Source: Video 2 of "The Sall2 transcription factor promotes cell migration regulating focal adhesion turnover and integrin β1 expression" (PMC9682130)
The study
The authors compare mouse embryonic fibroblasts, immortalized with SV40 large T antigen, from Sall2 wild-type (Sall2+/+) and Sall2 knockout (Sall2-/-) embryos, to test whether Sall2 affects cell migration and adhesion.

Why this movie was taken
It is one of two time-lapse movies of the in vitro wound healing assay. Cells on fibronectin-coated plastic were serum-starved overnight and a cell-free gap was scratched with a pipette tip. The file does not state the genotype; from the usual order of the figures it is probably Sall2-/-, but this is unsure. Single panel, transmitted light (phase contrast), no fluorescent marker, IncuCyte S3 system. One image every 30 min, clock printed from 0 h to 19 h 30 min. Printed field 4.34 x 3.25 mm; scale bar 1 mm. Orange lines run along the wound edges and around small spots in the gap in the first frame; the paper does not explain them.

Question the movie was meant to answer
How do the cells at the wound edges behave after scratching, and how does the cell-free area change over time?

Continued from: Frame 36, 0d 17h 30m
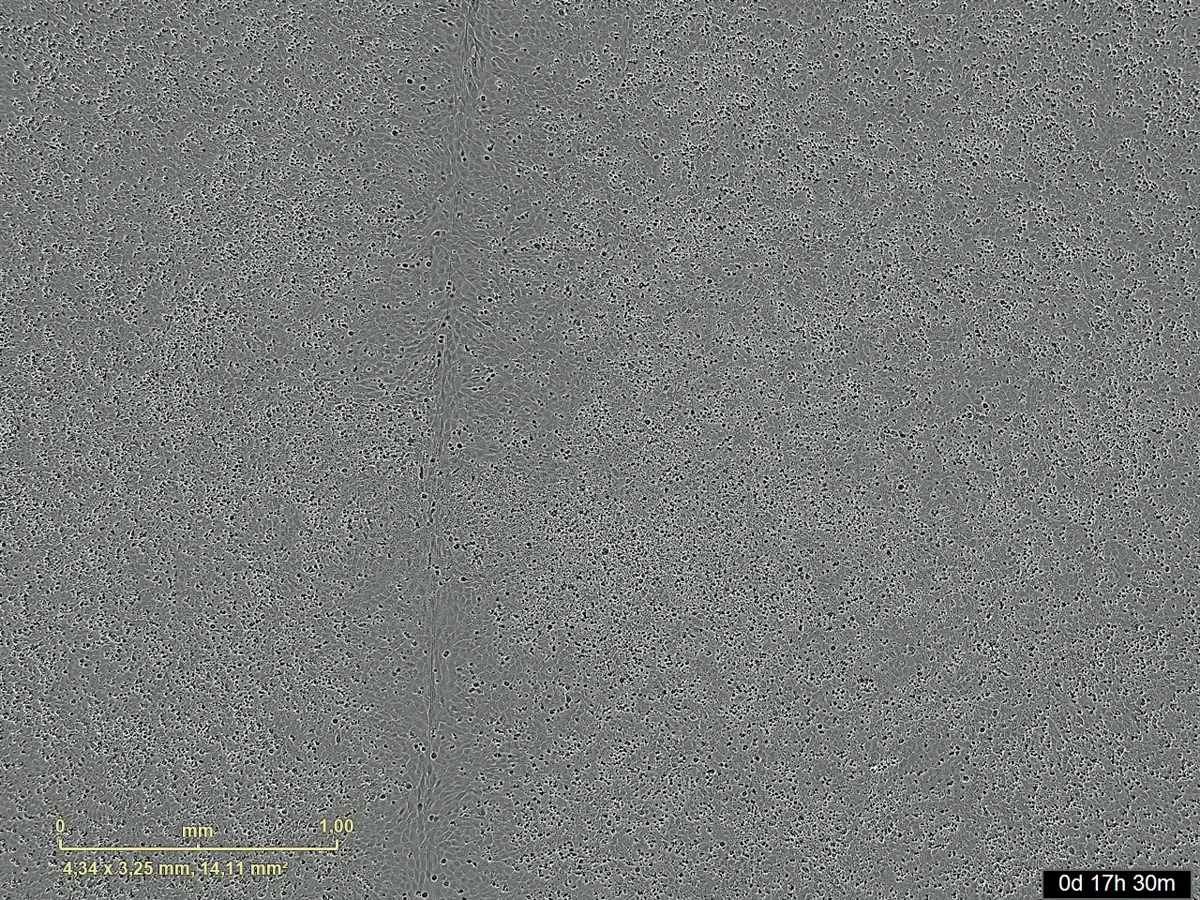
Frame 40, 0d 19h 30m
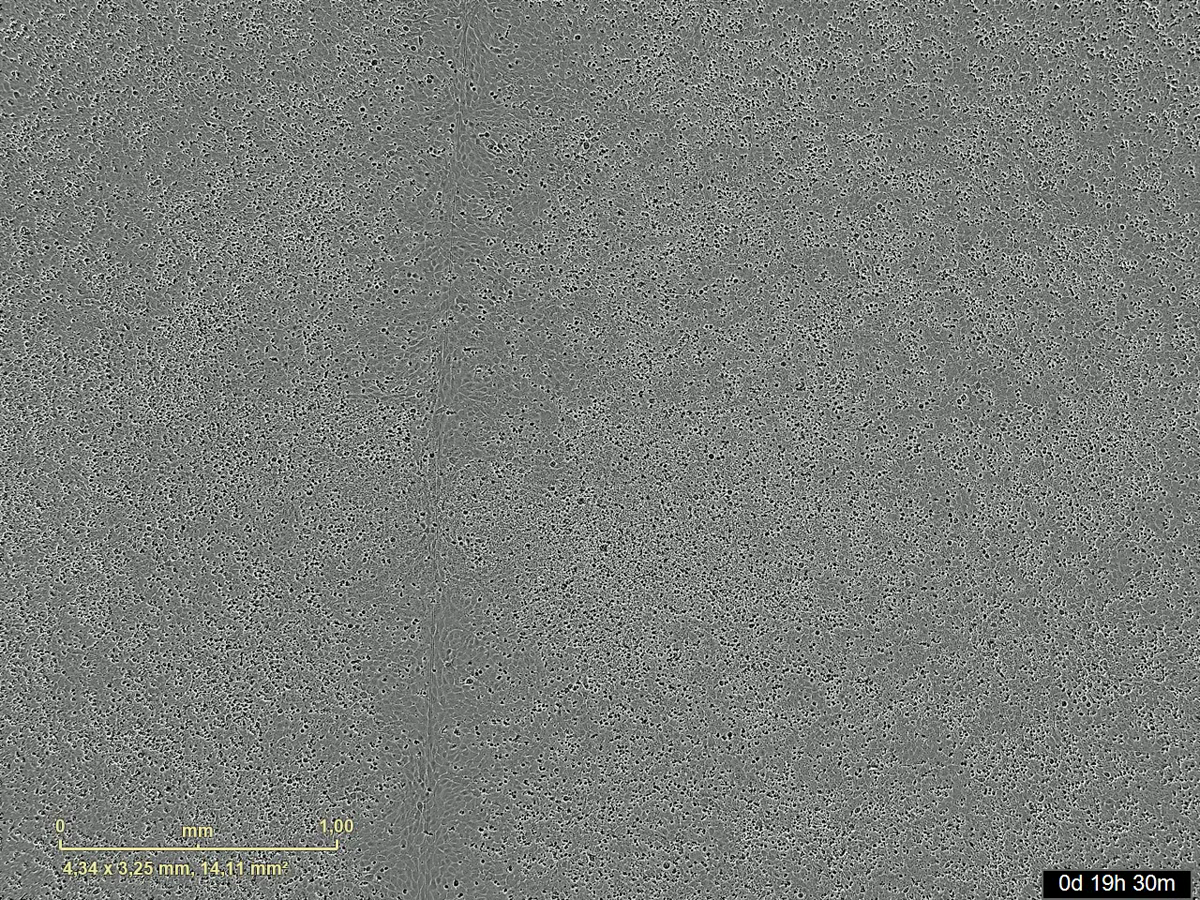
The fibroblasts have closed the wound but have not reached a steady state: the former strip is still slowly coming to resemble the crowded sheet. It remains smoother than the flanks, and a band along the score can still be followed in the middle and lower wound, but its edges are less distinct and the cells on either side slant toward it less clearly. Crowded cells with no free edge have lost the cue that polarized them, so orientation probably relaxes while density rises.

Small round profiles in the strip continue to increase, from about 160 per square millimetre at 17 h 30 min to 170 at 19 h and 230 in the last frame. That last jump rests on one image, but the trend has been upward since about 10 h. The distant sheet still has more than twice as many and is now nearly level, rising only from about 550 to 580. The profiles could be crowded or dividing cells, poorly attached cells or fragments; none can be identified here.

Over the whole movie, each edge advanced only about 8 µm in the first hour, then about 25 µm per hour from 2 h 30 min to 7 h 30 min, and cover was almost complete by 12 h 30 min. Density and texture still have not matched the surrounding sheet. Individual crawling and spreading remain the best explanation for closure. Any effect of Sall2 requires replicated comparison with the other genotype.

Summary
A scratch frees fibroblasts on one side. In other work, such cells polarize toward the space, grip fibronectin through integrins and crawl by actin protrusion and actomyosin contraction. Here the gap was about 0.45 mm wide at 0 h. After about an hour of little advance, both edges roughened and had narrowed it to about 0.38 mm by 2 h 30 min. By 5 h the fronts had broken into spindle-shaped leaders and rounded bays, and about half the area was covered. By 7 h 30 min streams of cells had reached the midline in many places and about a quarter of the gap was left. The two populations were meeting by 10 h and cover was nearly complete by 12 h 30 min. Afterwards the bridge packed slowly, keeping a lengthwise midline band and a smoother texture to 19 h 30 min.

The distant sheet changes as well. Its distinct spindles at 0 h fade, and small, round refractile profiles become about four times as frequent, from about 140 per square millimetre at 1 h 30 min to 330 at 10 h and 580 at the end. The wound strip gains them later and stays below half that density. Division may therefore have added crowding, although crawling still best explains the early closure.

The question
The edge cells invade from both sides as loosely coupled individuals and small streams, unevenly, with followers filling in behind. Each edge gains only about 8 µm in the first hour and about 25 µm per hour between 2 h 30 min and 7 h 30 min; closure then tails off as the last pockets fill. The 0 h, 5 h and 10 h frames show invasion and meeting; the 15 h and 19 h 30 min frames show a closed but still distinct strip.

The movie answers the descriptive question clearly, but the printed outlines give the area curve only partly. They vanish mid-wound from about 4 h, where fine debris stipples bare plastic, and everywhere by 10 h while some open ground remains. It cannot show whether Sall2 matters. The companion movie, whose genotype is also unstated, closes along nearly the same course, about half an hour ahead, and one field of each is too little for a comparison. Nor can this movie separate migration from division. That matters because immortalized Sall2-/- fibroblasts proliferate faster than wild type in other work (PMC6026872).

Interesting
First, the sheet changes from spindles to a crowd of small round profiles while cells in the wound strip stay elongated for longer. The profiles increase with distance from the wound, and the companion culture shows the same rise, so the change is probably not specific to one genotype. It could mean T-antigen-driven proliferation and piling up, rounding from weakened adhesion, or fragments of dying cells. The change is clear, its cause uncertain; focus may contribute, though strip cells remain resolved. Nuclear counts, EdU, a death dye and mitomycin C would separate these.

Second, cells within about 50 µm of the midline align along the wound and partly stay aligned after closure, while those farther out slant inward and gradually lose that slant. Collision between opposing streams may turn the midline cells, or the score may guide them. I am fairly sure of the alignment in the middle and lower wound, not of the mechanism. Comparing scratches with barrier-made gaps that leave no groove, while tracking cells, would test this.

Third, smooth rounded bays bordered by curved cells persist beside advancing leaders at 5 h. They suggest contractile cells strung between adhesion sites, or patches of lost fibronectin. I am moderately confident of the shapes only. Fibronectin staining, paxillin and actin imaging, and low-dose blebbistatin would distinguish the two.

